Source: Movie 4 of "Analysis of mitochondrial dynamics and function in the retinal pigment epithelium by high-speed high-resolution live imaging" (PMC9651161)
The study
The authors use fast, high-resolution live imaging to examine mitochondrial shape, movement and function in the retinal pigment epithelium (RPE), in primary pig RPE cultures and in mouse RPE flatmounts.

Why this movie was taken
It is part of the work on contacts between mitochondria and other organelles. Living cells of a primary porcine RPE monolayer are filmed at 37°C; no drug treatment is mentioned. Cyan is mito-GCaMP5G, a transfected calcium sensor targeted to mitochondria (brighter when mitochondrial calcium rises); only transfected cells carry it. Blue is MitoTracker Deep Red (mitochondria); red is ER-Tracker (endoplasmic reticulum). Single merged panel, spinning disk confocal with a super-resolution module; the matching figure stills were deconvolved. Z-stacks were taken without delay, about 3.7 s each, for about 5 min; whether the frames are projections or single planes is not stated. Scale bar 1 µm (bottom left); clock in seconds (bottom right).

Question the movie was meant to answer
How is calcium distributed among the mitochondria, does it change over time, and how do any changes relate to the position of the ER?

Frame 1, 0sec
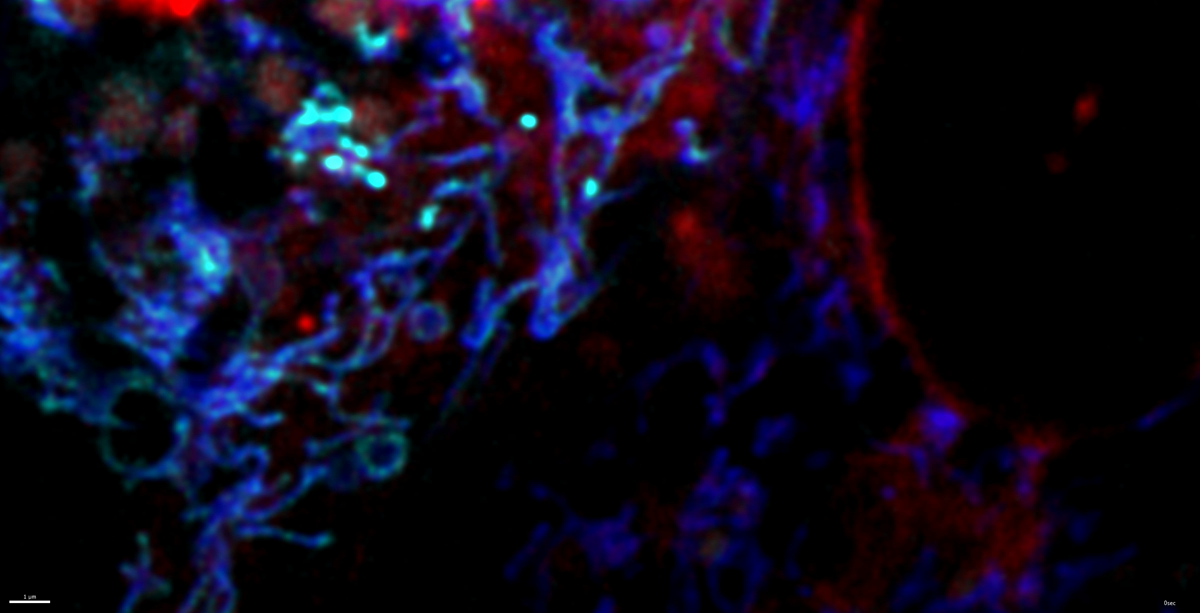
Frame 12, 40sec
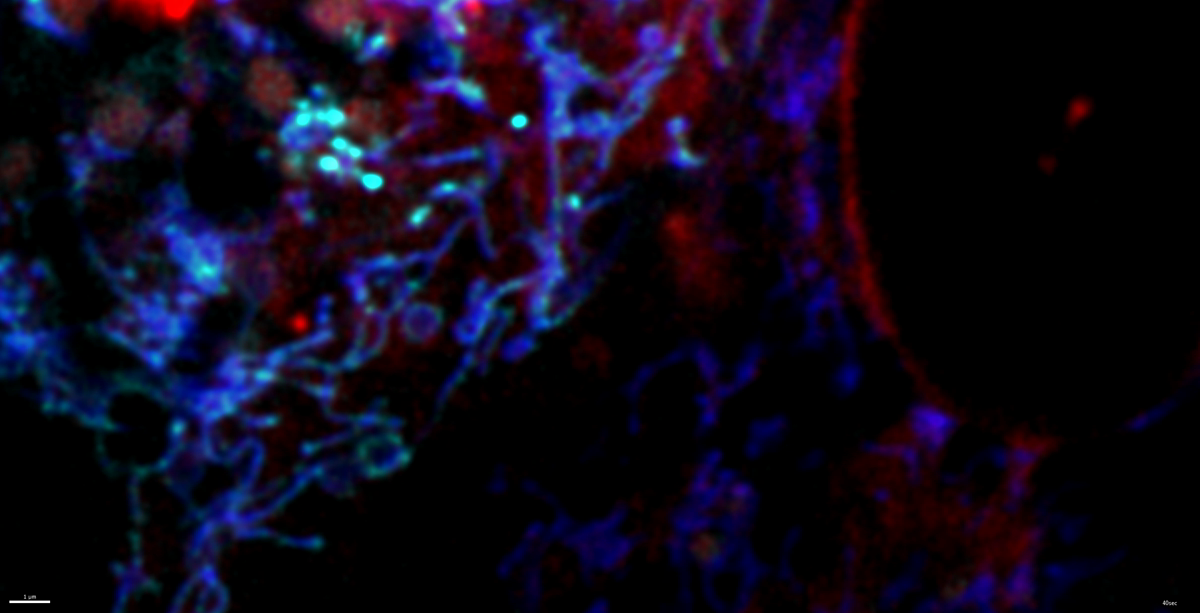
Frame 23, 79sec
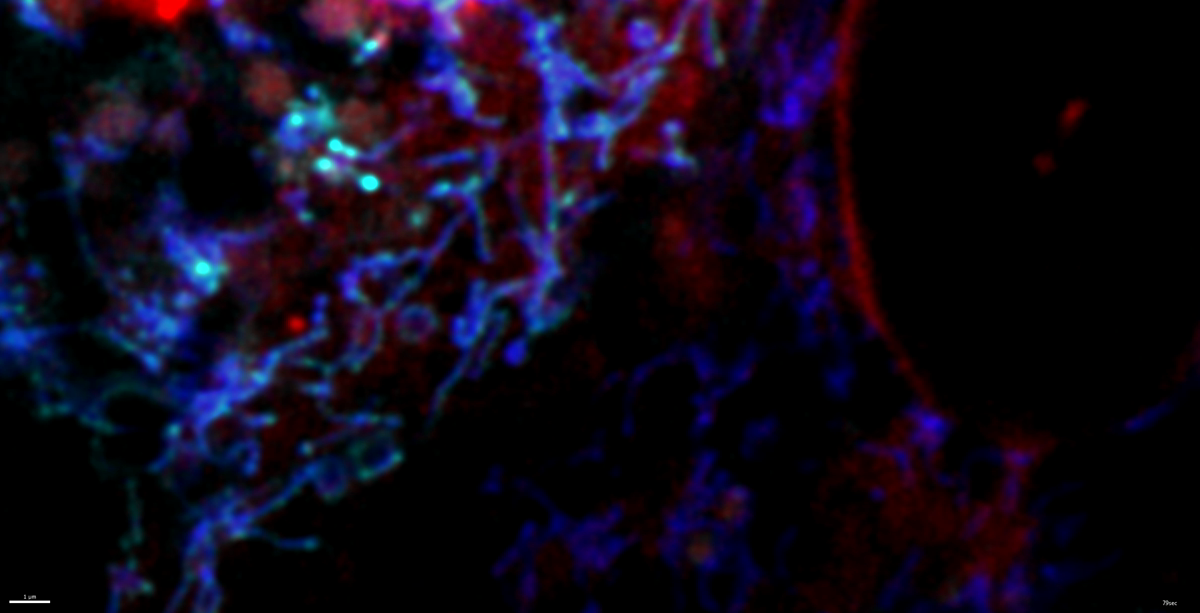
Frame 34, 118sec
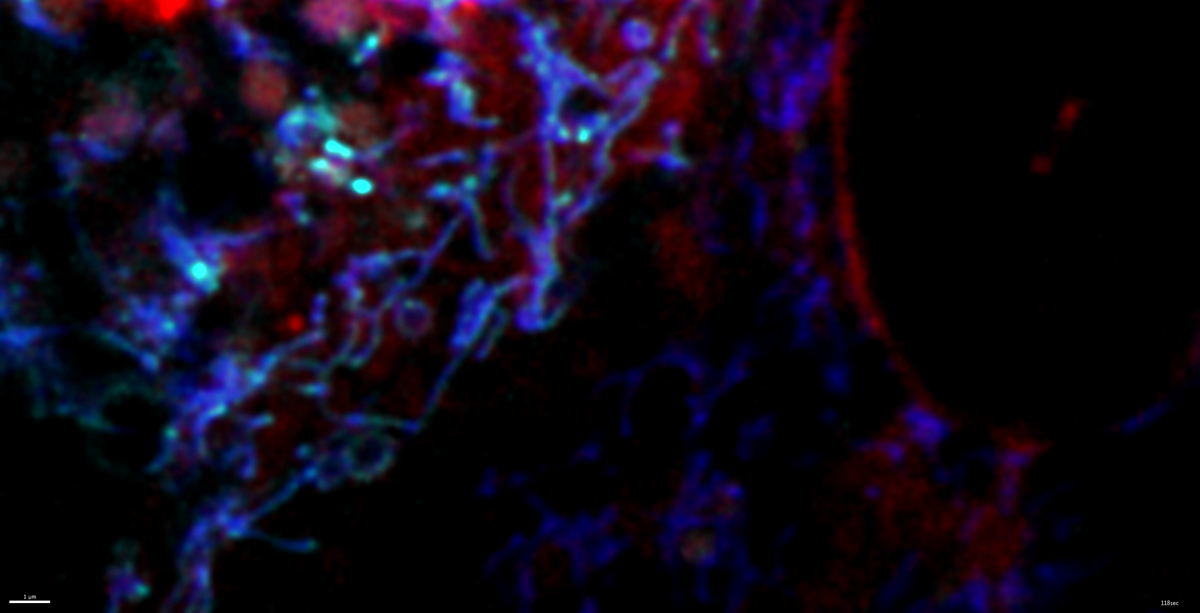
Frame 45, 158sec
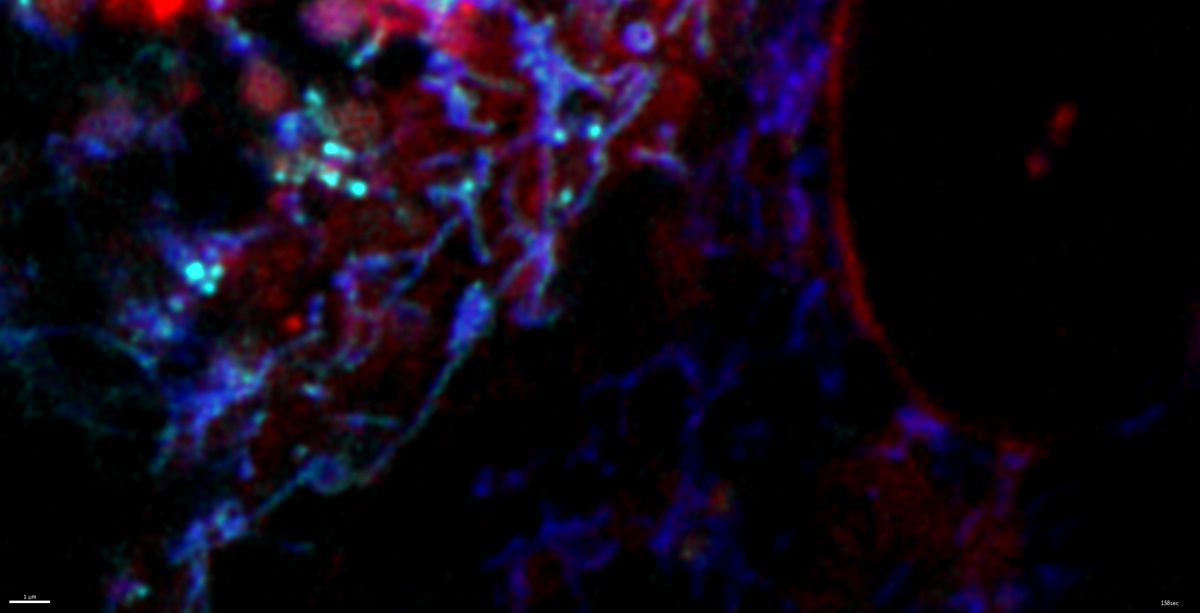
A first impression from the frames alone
A calcium-bright mitochondrial tip leaves its thread, touches the long tubule and disappears within one or two stacks. The compact mito-GCaMP5G body stays intense at the end of a thin MitoTracker thread through frame 17. In frame 19 it lies against the long tubule, with beads lit on the other side of the tubule; by frame 22 it is absent. The thread tip stays behind. Tip detachment followed by kiss-and-run or full fusion would dilute a high-calcium matrix into a large tubule, so the body would vanish with only a modest rise in the recipient. That matches what is seen. It would be direct matrix-to-matrix calcium handover rather than ER-mediated transfer. Export or defocus remains possible.

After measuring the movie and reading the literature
Bright mitochondrial bead detaches, vanishes, probably reappears
Once in this one movie, a tiny calcium-bright bead leaves the end of a thin mitochondrion, is caught beside a larger one and drops from view, but an equally bright bead shows up about a micrometre away half a minute later, so the picture does not show that its contents were poured into the larger mitochondrion.

Untested first. Whether matrix mixed, where the bead was in depth, and whether it is a mitochondrion cannot be decided from this merged, saturated movie. There is one event.

What is seen. A bright mito-GCaMP5G bead sits at the end of a faint MitoTracker thread in 18 of 18 frames. In frame 19 it lies on the edge of the long tubule, 0.65 µm away and about 30% dimmer; the thread end stays behind. In frame 20 it is gone from that site. Drift and sharpness are steady. The beads 'lit' across the tubule were mostly there already, and two beads out of contact brightened as much in the same stack.

What does not follow. Handover predicts a recipient rise. It exceeded placebo noise in 0 of 3 zones. The test is weak: the whole donor signal spread out would add about 10%. The stronger objection is that, after dimmer beads in frames 20-21 and 25-27, a bead of comparable integrated brightness appears in frame 28, 1.2 µm from the contact. This probably meets the first reader's own refutation condition, although no candidate exists in frames 22-24 and the kymograph shows no continuous track.

Could beads move so? Apart from frame 28, the two saturated tracks that begin abruptly in a dark place (frames 68 and 76) are both preceded by a dimmer, displaced bead; hops are roughly 13-38 px per stack. The 27-to-28 step is 34 px. Against this, some beads simply brighten in place, and the beads of frames 20-27 are much dimmer than in those hops. I favour a small free organelle seen intermittently (60%) over loss of signal plus an unrelated bead (26%).

The ER. By eye I saw no change. Measured, red falls at the donor spot and modestly at the contact. The donor fall is bead-sized and recurs where 3 of 3 other beads left, so red travels with beads, by content or display colour. The contact dip remains unexplained. This does not establish an ER role.

Source paper. This is the authors' own example: Fig. 4A arrows this body and later beads to its right; Fig. 4B plots it as donor and this tubule as recipient. They attribute the transfer to the ER. Their recipient trace spikes as the bead arrives and falls back before rising; that a moving bead contributes is my inference.

Literature. Transient mitochondrial coupling and paired fusion-fission are established. What is left as new is an unsupported mechanism. Next step: raw unsaturated z-planes for frames 18-28.

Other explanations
1. Direct fusion or kiss-and-run with matrix handover (first reader), about 8%. For: 1 of 1 contact followed by loss within one stack; far-side bead slightly higher afterwards. Against: rise in 0 of 3 recipient zones (weak test), the far-side bead pre-existed, non-contact beads rose too, a comparably bright bead returns. Decisive test (matrix photoactivation) cannot be run here. 2. ER-mediated transfer (authors), about 6%. For: ER-stained surroundings; red falls at donor and contact at the event, which corrects my earlier by-eye 'no change'. Against: the donor drop is bead-sized and recurs at 3 of 3 other departing beads, so it is best read as red carried by the bead or by its display colour, not ER remodelling; no significant change at the rung (+5.0, 23% of placebos). The contact dip is modest and unexplained. The paper's recipient curve, read by eye, spikes near 70 s, falls to baseline near 85-90 s, then rises again; that later rise is what a returning bead inside or beside the region could give. 3. Calcium efflux, pH change or permeability transition, then an unrelated bead lighting up at frame 28, about 26%. For: one body fades nearly in place in frames 11-13. Against: the body fades only after moving. 4. Whole-field focus jump, drift or splice: disfavoured. Local z-exit of the bead stays open as part of the best explanation.

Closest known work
Nearest: PMC9651161 (opened), the same event, same donor and recipient, plotted. Left over: only the one-frame contact at 66 s, the detachment from the thread, and a rival mechanism that is not supported. PMC3981180 (opened): contiguous mitochondria equilibrate through an OPA1-dependent pore without matrix-protein mixing; it cites Liu et al. 2009 kiss-and-run with exchange of soluble matrix proteins (2009 paper itself not opened). Same kind of contact; differs in pH probe and a proper paGFP test. PMC3359327 (opened): paired fusion-fission and fission-fusion events in HeLa and MEF cells; no calcium handover in passages read. PMC3228761 (opened): spontaneous single-mitochondrion pH and ion transients in astrocytes without detectable Ca2+ change; relevant because a GFP-type sensor may flicker with pH. PMC7616637 (search abstract only): inner-membrane vesicles lacking matrix; differs because this sensor is matrix-targeted.

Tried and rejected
Integrated green balance in fixed boxes: rejected as a conservation test (saturation, non-linear sensor, boxes overlap the body). Its recipient/control ratio drifts upward across the event, but the box includes the contact spot and the dimmer beads; the masked test in a check shows no step. Blue as proof of mitochondrial identity: rejected because of the merge. Whole-field defocus or splice: not found. Kymograph: no continuous track from frame 21 to 28, which counts against my reading. ER step: first judged absent by eye, then measured and found present but bead-sized.

